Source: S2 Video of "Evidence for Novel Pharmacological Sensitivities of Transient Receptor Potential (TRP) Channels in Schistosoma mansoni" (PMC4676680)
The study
The authors expose different life stages of the parasitic flatworm Schistosoma mansoni to compounds that act on mammalian TRP ion channels, such as capsaicin, and record how the worms move. They also use RNA interference in adult worms to test which channel genes matter.

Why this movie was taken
It is the no-drug recording of cercariae (a larval stage), made before 60 µM capsaicin was added. A companion movie shows the same animals in capsaicin. Single grey-level view, no fluorescent marker or stain mentioned; no genetic treatment. Several cercariae are in the field. The paper describes a stereomicroscope and camera at 2 frames per second for another larval stage; that the same set-up was used here is likely but not stated. Caption: 2 frames per second over 150 s; the file has 250 frames, fewer than the 300 this implies, so exact frame timing is unsure. No clock or scale bar is visible.

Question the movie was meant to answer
How do cercariae move, and do they change position, when no drug is present?

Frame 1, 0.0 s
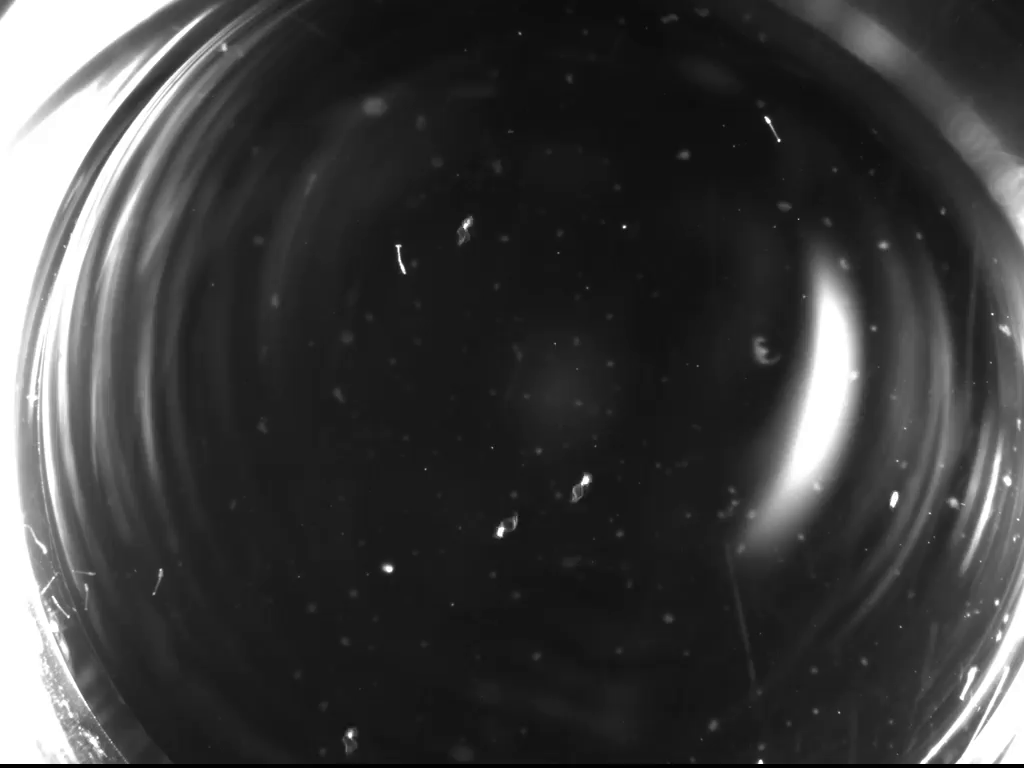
Schistosoma cercariae are the free-swimming larvae that leave the snail and must find human skin. Each has a muscular body, carrying the suckers and penetration glands, and a forked tail that drives swimming. In other work, fast-contracting striated tail muscle bends the tail from side to side. Cercariae typically alternate tail-first swimming bursts with passive sinking. They do not feed, so a finite glycogen store has to cover both swimming and invasion, and resting between bursts saves fuel. Sensory endings and a small nervous system adjust this pattern to light, warmth and skin chemicals.

Capsaicin activates TRPV1 in mammals, but genome surveys find no clear TRPV gene in schistosomes. The experiment therefore asks whether the drug alters this motor system anyway, and this drug-free recording supplies the baseline.

The larvae already appear to be in mixed states. At least four, including the pair near the centre of the dish, show a bright body joined to a looped, figure-of-eight outline, probably the envelope swept by a tail beating faster than the exposure. Others, in the upper half and near the dish edge, are sharp and nearly straight, which suggests resting or drifting tails. One frame cannot show whether the beating larvae are travelling.

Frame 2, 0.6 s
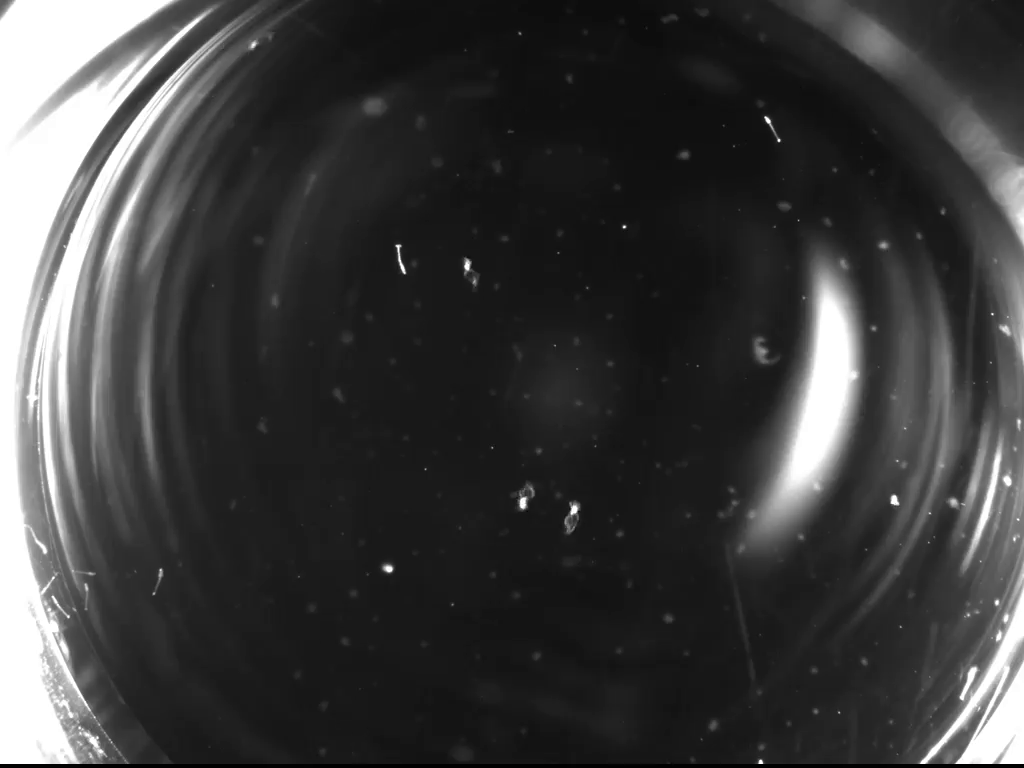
The swimming cercariae are travelling tail-first, so the tail beat inferred at 0.0 s does give net propulsion. The upper swimmer and the central pair have each moved about one larval length, and in all three the looped tail leads while the bright body trails. The pair have passed each other in nearly opposite directions while debris stayed put, which argues against a current carrying them. A fourth swimmer, at the lower edge, has left the view, its tail having pointed outward. Headings also turned slightly.

The loops persist while the animals advance, as expected if tail muscle keeps contracting alternately on its two sides. In other work, the stiffly held fork makes the stroke asymmetric, letting a small larva in viscous water gain ground from back-and-forth bending.

The sharp, straight larvae have not moved. They are probably resting, though dead animals would look the same over so short an interval.

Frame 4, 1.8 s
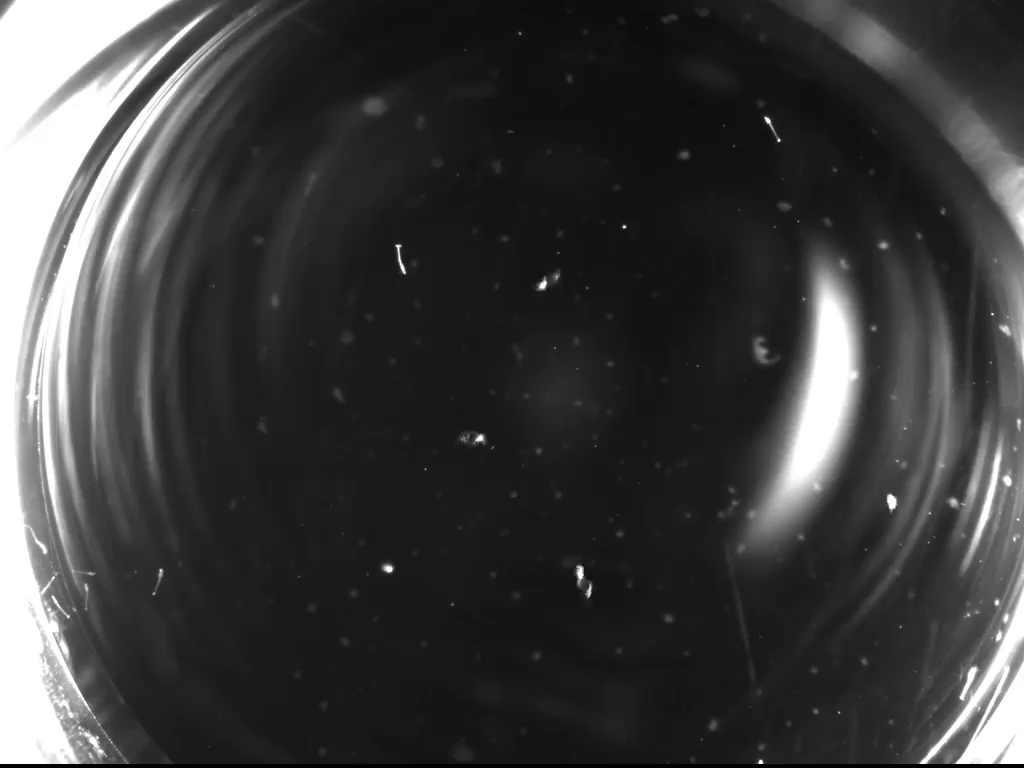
The swimming cercariae are sustaining tail-first bursts and steering as they go. Each of the three tracked larvae has travelled roughly two to three of its own lengths, at a similar pace in both halves of the interval and with its tail still swept into loops, so their motor drive shows no pause. A fifth swimmer, near the upper edge, moved outward and is no longer visible.

The paths curve. The upper larva and the left member of the former central pair have each turned by about a quarter turn or more, while the third has veered more gently. All three bend the same way as seen from above. Unequal bending on the tail's two sides, or flexing of the body acting as a rudder, could produce such turns. A shared handedness, perhaps from body rotation, is possible, but three animals could agree by chance.

The straight larvae remain in place, so vigorous swimming and immobility coexist without drug.

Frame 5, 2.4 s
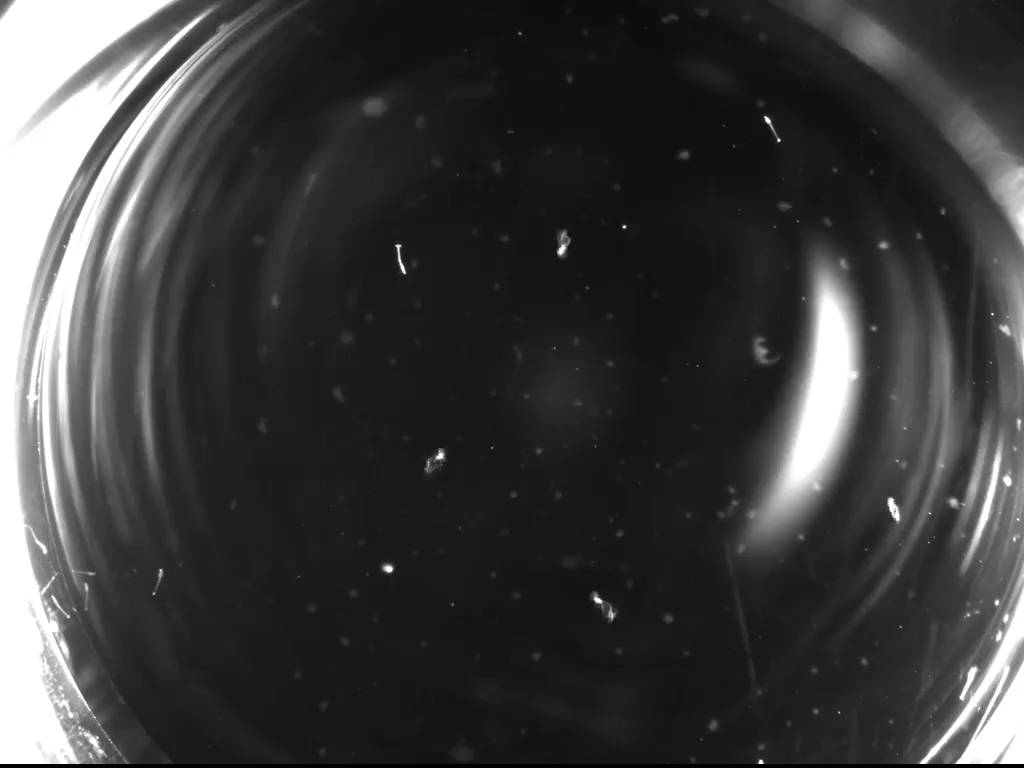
The swimming cercariae keep up their tail-first bursts, and the turning bias from 1.8 s persists. All three tracked larvae have gone roughly another one to one and a half body lengths, still with looped tails leading. The upper larva and the left member of the former pair have each turned by about an eighth of a turn, the third by less, again all in the same direction as seen from above. Because they started from different headings, a common light or chemical target is a poor explanation. A built-in asymmetry fits better, perhaps body rotation coupled to drag at the dish floor or water surface, though these are still only three animals.

A larva near the dish's right side, compact at 1.8 s, now shows an elongated, looped outline but has shifted only slightly. Its tail is probably beating, so it may be swimming partly along the viewing axis or just gathering way.

The straight larvae still have not moved.

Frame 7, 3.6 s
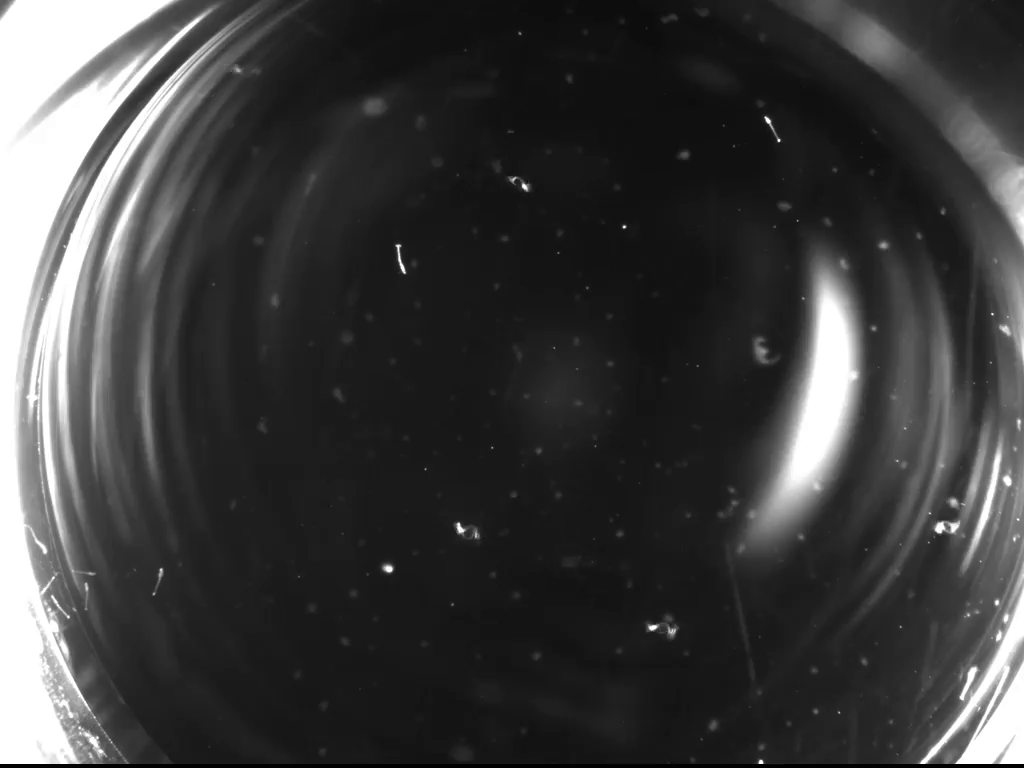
The right-hand larva is now clearly swimming, which settles the doubt at 2.4 s. It has covered about two body lengths toward the dish wall with its outline still looped, so its tail beat now gives net movement in the plane of view. The other three tracked swimmers advance another two to three lengths without pausing, as expected if their tail muscle is still in one sustained burst.

All four turn anticlockwise as seen from above, the left larva most sharply, and a faint swimmer that has come in from the upper left rim seems to curve the same way. This strengthens the case for a built-in chirality, probably body rotation coupled to drag at a nearby surface. A swirl of water is less likely, because the right-hand larva heads outward across any such flow and debris stays put, although settled debris would feel little current. Curved paths keep larvae circling locally rather than dispersing in straight lines.

The straight larvae remain motionless.

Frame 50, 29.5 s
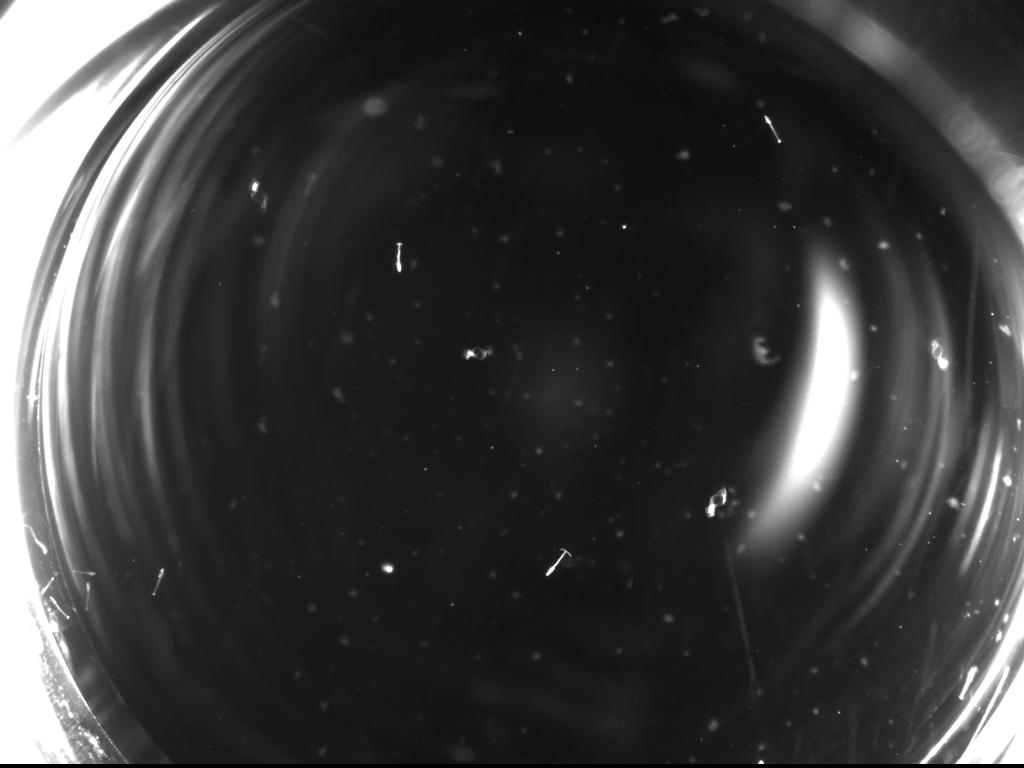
The cercariae alternate swimming with rest on a scale of seconds. The upper swimmer had already stopped by 4.2 s, its body and stem sharp and straight, and beat again about 3 s later. Near the lower centre another has now stopped in the same way, its looped outline giving way to a straight stem with the fork spread ahead. Motor neurons have probably stopped driving the tail muscle, though one frame cannot show how long this pause lasts.

Four others still beat their tails and travel. All five swimmers curved anticlockwise in the final seconds; the central larva nearly closed its own small circle and the upper-left one completed a circle. These separate centres argue strongly against one dish-wide swirl and favour built-in chirality. Such circling spends fuel with little net displacement.

The resting larva left of centre ignored a neighbour at about 16–19 s that swam across it, stopped twice almost touching its body, and then left. At about 28 s another swimmer passed as close, and this time the larva hooked its tail and then lay straighter, without starting to swim. Fluid push, contact or its own muscle could explain this, so it does not prove the larva is alive. The upper-right and edge larvae remain in place.

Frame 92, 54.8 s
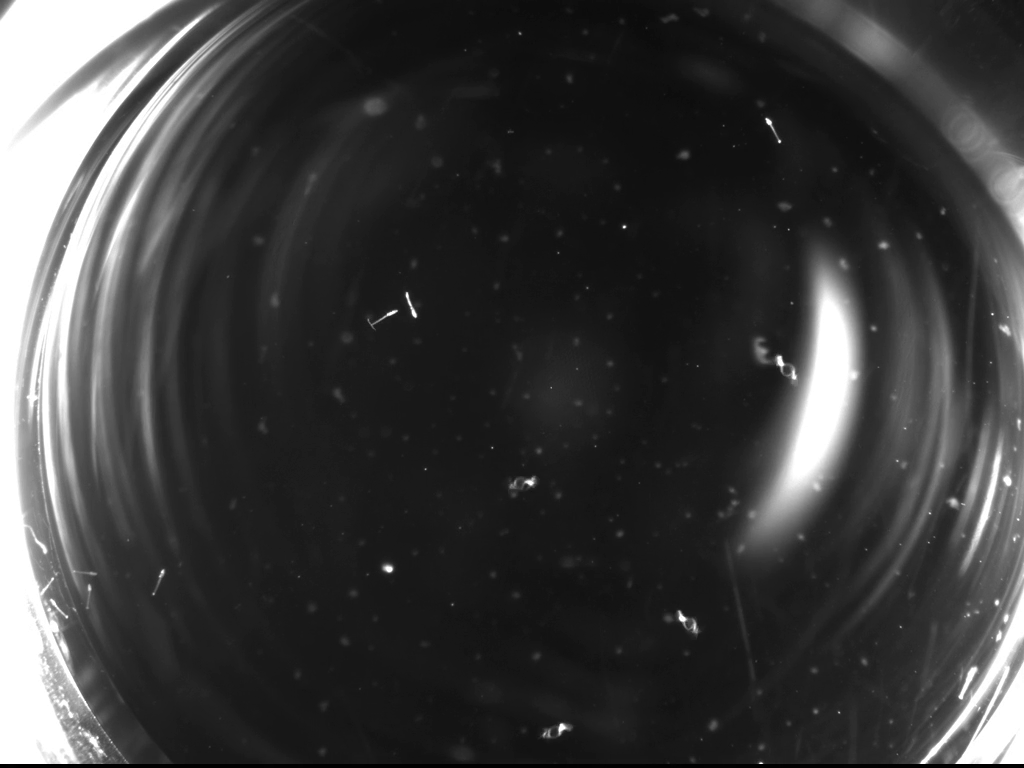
The larva left of centre has broken its long rest, so it was alive, which settles the doubt from 29.5 s. It held still until about 52.4 s, then its tail blurred into loops. A circling neighbour was still several larval lengths away, so contact probably did not trigger the start, though fluid disturbance or light could have. Unlike the tail-first swimmers, it seems to have moved body-first: the body led and the fork trailed for roughly one and a half lengths, and by 54.2 s a larva in the same orientation lay straight and still at the end of that line. Body-first swimming is a known S. mansoni behaviour, linked to active attachment (PMC2632657). The neighbour then came close and also stopped, with its fork spread. The two crossed near each other, so this identity is the simplest reading, not certain.

Motor drive also stops and restarts quickly. The larva that was straight at 29.5 s was beating again about a second later. One lower larva straightened with its fork spread, stalled, and was swimming again within 1 to 1.5 s. The lowest larva looked sharp in some frames yet kept advancing, perhaps because its body rolled and turned the tail beat edge-on.

Three swimmers circled anticlockwise, one almost completing a loop in about 4 s, but the lowest bent gently the other way. The chirality is therefore a bias, not a rule. The upper-right and edge larvae remain in place.

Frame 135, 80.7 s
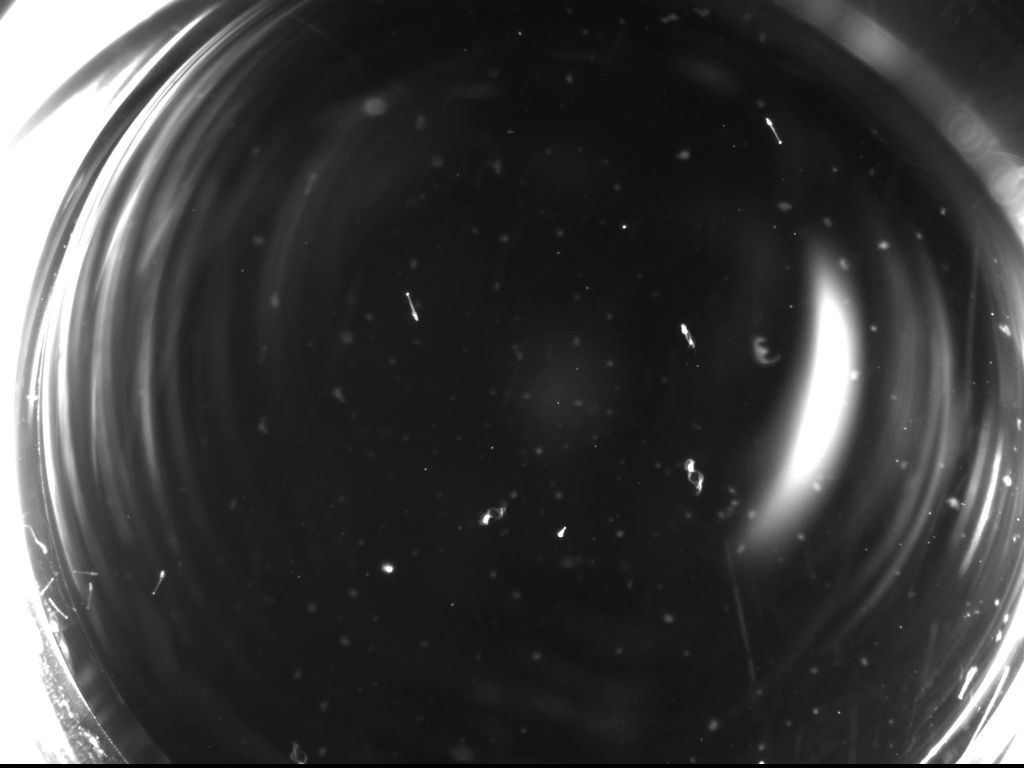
The cercariae keep alternating between burst and rest, and the timing is individual. Within the same second or so, after 77.7 s, one swimmer in the right half stopped with its stem straight and fork leading, while a resting, straight larva nearby began beating and left fork-first. Opposite switches so close together argue against a shared trigger such as a light change and favour each animal's own nervous system setting its bouts.

The stopped larva stayed put for about 2 s but looked progressively shorter, so it was probably tilting toward the viewing axis, perhaps sinking. At 80.7 s its outline broadened, possibly a restart. The lower-central larva also pivots on the spot, foreshortened, consistent with a near-vertical passive posture.

Both sustained swimmers curved anticlockwise, the left one through rather more than half a loop. The larva that settled left of centre at about 54 s has stayed there, straight, while its neighbour swam away within about 2 s of stopping. It is therefore in a second long rest, either attached to the dish or simply inactive. The upper-right larva and those resting along the edge remain still.

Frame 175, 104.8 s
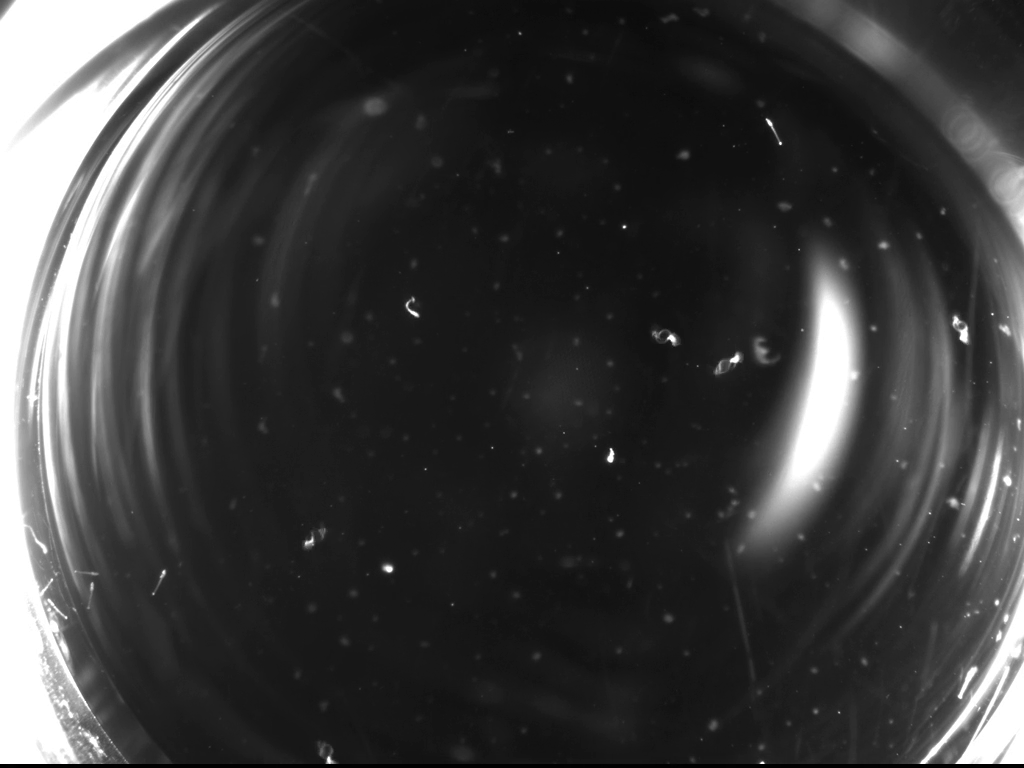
Without drug, the cercariae still alternate between burst and rest at 104.8 s, but several switches now coincide. Within about 1 s near 102 s, two straight larvae in the lower half and a third at the lower edge began beating and left their spots. A shared stimulus such as vibration or a light change is possible. However, several larvae rest at any moment and starts are frequent, so a coincidence of three is also expected by chance.

The left-of-centre larva, after more than 40 s straight, has been hooking and relaxing its tail since about 99 s without travelling, so this did not begin with the cluster of starts. No neighbour is close and its body stays put, so its own muscle is acting. In other work, S. mansoni cercariae resting on a dish curl the tail slowly with the body as the point of attachment (PMC2632657), which fits, though weak motor drive remains possible. One of the starters stopped within about 1.5 s and now looks foreshortened, probably tilted.

Two sustained swimmers curve anticlockwise, one through about three-quarters of a loop. A lower larva, however, swam most of a clockwise loop at about 95–100 s, and the lower-left starter turns clockwise too. Turning direction is thus not fixed across larvae. The upper-right larva and those resting along the edge remain still, whether quiescent or dead.

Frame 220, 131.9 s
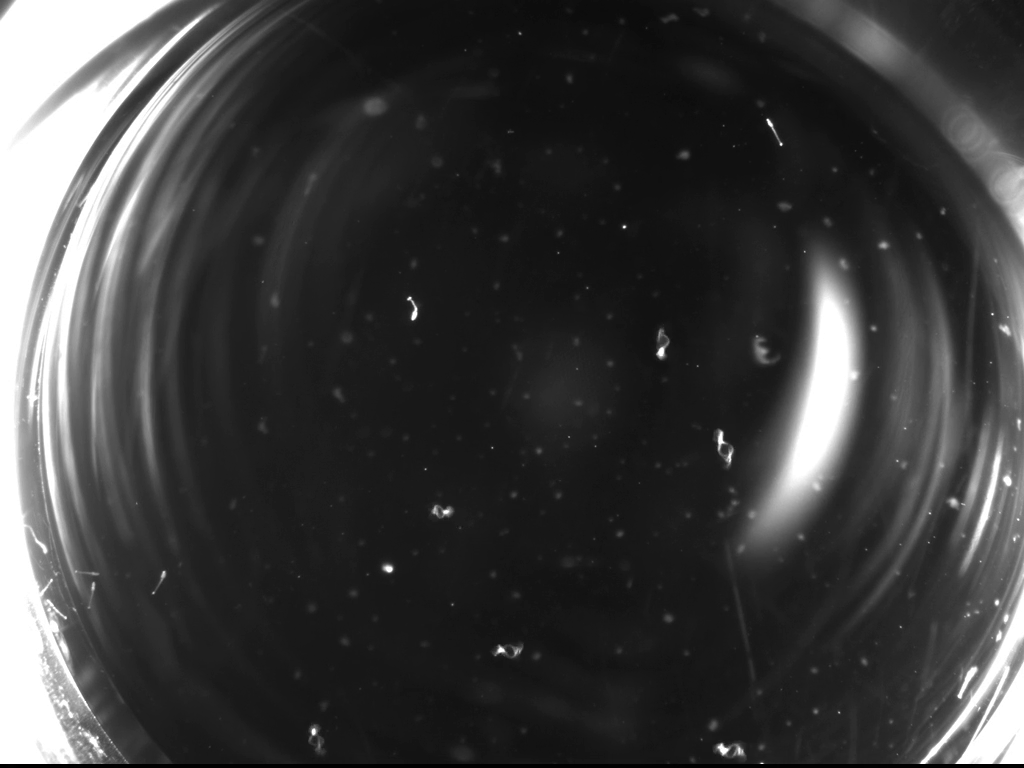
The undrugged cercariae still alternate between bursts and rests after more than two minutes, so the population shows no obvious fatigue in its swimming. Four swimmers circle anticlockwise around separate centres, three through rather more than half a loop and the lower one through a full circle in about 4.5 s, which again favours a built-in turning bias. The central one straightened with its fork spread at 128.9 s, then resumed within about a second, so its pause was brief. Three swimmers also advanced unusually far in that step, but a dropped frame explains this better than a shared sprint.

Three resting larvae, two on the right side and one below centre, began beating within the same half second or so at about 128 s. The one below centre stopped again by 129.5 s, stayed nearly in place for about 2 s, and is beating now. The lower-left larva, foreshortened and probably tilted, started only about 0.6 s ago, and other resters did not respond. A second cluster of starts keeps a shared trigger possible, but chance overlap of individually set bouts would look the same.

The left-of-centre larva hooked its tail until about 110 s, lay straight, and now bends it slightly, with its body where it was at 104.8 s. Its muscle evidently works, so attachment to the dish is plausible. The upper-right and edge larvae remain still.

